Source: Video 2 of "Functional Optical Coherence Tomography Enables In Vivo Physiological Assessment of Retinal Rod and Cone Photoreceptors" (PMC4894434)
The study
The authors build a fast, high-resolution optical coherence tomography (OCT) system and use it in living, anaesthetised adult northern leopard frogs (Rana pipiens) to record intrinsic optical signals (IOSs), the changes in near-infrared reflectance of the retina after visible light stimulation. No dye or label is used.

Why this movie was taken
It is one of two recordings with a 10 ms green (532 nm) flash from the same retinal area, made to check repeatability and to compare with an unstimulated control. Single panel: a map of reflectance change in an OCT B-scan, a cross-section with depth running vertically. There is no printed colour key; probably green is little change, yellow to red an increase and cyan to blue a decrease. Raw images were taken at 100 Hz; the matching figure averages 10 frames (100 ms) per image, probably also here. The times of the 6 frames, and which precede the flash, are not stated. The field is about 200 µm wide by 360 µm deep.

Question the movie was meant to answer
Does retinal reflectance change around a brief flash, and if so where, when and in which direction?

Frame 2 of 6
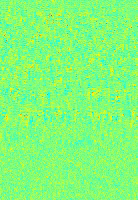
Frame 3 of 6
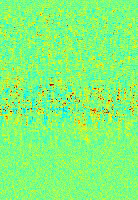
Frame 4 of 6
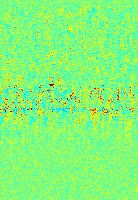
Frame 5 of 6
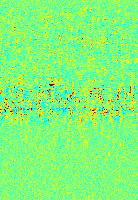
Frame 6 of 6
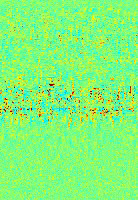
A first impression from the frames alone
The bias toward increases may come from how relative change is calculated, not from a true net brightening. Seen: increases outnumber decreases and supply most extreme points, yet strong spots of both signs lie side by side. Established: if the map is a change divided by starting reflectance, a decrease cannot exceed 100 percent while an increase has no limit, and dark speckles give the largest ratios. Inference: outer segments that only rearrange their scatterers, with no more light returned in total, could give this positive skew. The repeat recording would show the same bias for the same reason, so that agreement does not establish direction.

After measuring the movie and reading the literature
Much of the brightening bias is arithmetic
After a flash, frog light-sensing cells seem to brighten more than they dim, but much of this arises because a percentage change can rise without limit and fall only to minus 100 percent; in the one suitable recording the bright-dark pattern reshuffled while total light stayed level within about 2 percent, although other recordings leave room for a small real gain.

The test that would settle this, comparing each pixel's change with its starting brightness and summing the layer's light, cannot be run on the main movie, which holds only relative change. It was run on one other recording.

The observation is real. In 4 of 4 post-flash frames, 6-8% of outer-band pixels exceed +0.5 and about 2% fall below -0.5; none believably passes -1. The colour bar confirms dI/I. On a log scale most skew disappears and the mean is within two standard errors of zero in all four frames. Two things go against a pure arithmetic reading: doublings still outnumber halvings, unless colours are decoded by brightness, and the pre-flash baseline is slightly negative.

The registered OCT movie s10 provides raw intensity. Near frame 98 the outer-segment speckle changes abruptly and stays changed; the inner retina shows no step. That this is the flash is inferred. Outer-segment total changes by +0.2 +/- 1.1%, yet dI/I computed from these images averages +0.12, with three times as many strong increases as decreases. Swapping before and after leaves the bias, so the bias cannot indicate direction. Of the largest increases, 96% start in the darkest third; absolute differences are symmetric. A weaker bias appears even without the event. Both refuting conditions therefore fail, in 1 of 1 movie that can test them.

The other movies are less tidy. Positive skew appears in 5 of 5 opened. The mean log ratio is above two standard errors in 4 of 4 post-flash frames of the dark-condition map s6 and 2 of 4 in the repeat s2, shrinking with luma decoding. The before/after pair s8 rises 1.7-2.6%, about 1.7 standard errors; a late s10 window rises 1.9 +/- 1.1%; and the RPE edge steps up 2.8%, outside its null range, though a window test gives 1.8 +/- 1.9%. A small real gain in some recordings is thus quite possible. It would be too small to create the skew.

Seen: a ratio bias large enough to reproduce the paper's +1.0 and -0.4 from a layer with flat total light. Untested: the physical mechanism of the reshuffling; a search for displacement dipoles found nothing distinctive.

The authors plot the asymmetry and name displacement as one cause of mixed signs; they do not discuss the ratio effect or claim net brightening. Interference-driven, two-way intensity change is known in human cones. What remains is a caution: here, unequal positive and negative curves do not by themselves show the direction of reflectance change.

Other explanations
1) True net brightening as the main cause of the bias: about 8%. For: the measurements listed as AGAINST above. Against: in s10 the bias persists when time is reversed and OS total is flat; a 1-3% gain cannot make 3:1 tails. 2) Ratio bias plus a small true gain (1-5%) in some recordings: about 40%, overlapping the best explanation. For: s6, s2, s8; s10 RPE step +2.8% outside its null range (-2.5 to +0.5%) and all-outer +1.0% just outside. Against: s10 RPE window test +1.8 +/- 1.9%; OS step +1.05% inside its null range (-0.7 to +1.6%). In s6 the symmetric-log part explains only 49-66% of the mean by ordinary decoding, 83-121% by luma decoding. 3) Colour or codec artefact as the cause of the skew: about 5%; the paper's own curves are skewed the same way, but exact tail counts do depend on decoding. 4) The 3-SD pixel-selection rule: may add to the averaged curves of Figs 3-5, not to the unthresholded maps; untested. 5) Eye motion as the cause of the stimulus-locked pattern: about 5%; the inner retina shows no step, though motion and noise give a weaker version of the same bias.

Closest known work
Nearest opened: PMC4894434 (source) - same data, displacement as one cause of mixed signs; left as new is only the check that the skew survives time reversal, comes from dark pixels and coexists with a flat OS total, in one movie. PMC3829831 (opened, passages): human cones; interference drives intensity changes, about half of which must be constructive, and baseline intensity depends on interference; no dI/I skew test. PMC9013890 (opened, passages): reviews positive/negative active-pixel analysis and normalisation to the inner retina; the passages returned do not discuss dark-baseline bias. PMC11770343, PMC12775420, PMC11186825: search abstracts only; outer-segment deformation, not ratio bias. The authors' cited displacement papers were not found in the searches.

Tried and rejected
Dipole test (negative autocorrelation lobes): no clear lobe and no difference from pre-flash frames, so it gives no support for displacement. Pixelwise match of main with its repeat: about 0 at all shifts tried; registration unknown, so whether the same pixels rise is untested. s8 unsmoothed: forward and reverse bias similar, largely noise. Values below -1 as real decreases: rejected, impossible for dI/I. Main starting brightness: figure pixels not available as numbers. Movie grey scale unknown: linear and two squared versions tried, same conclusion.

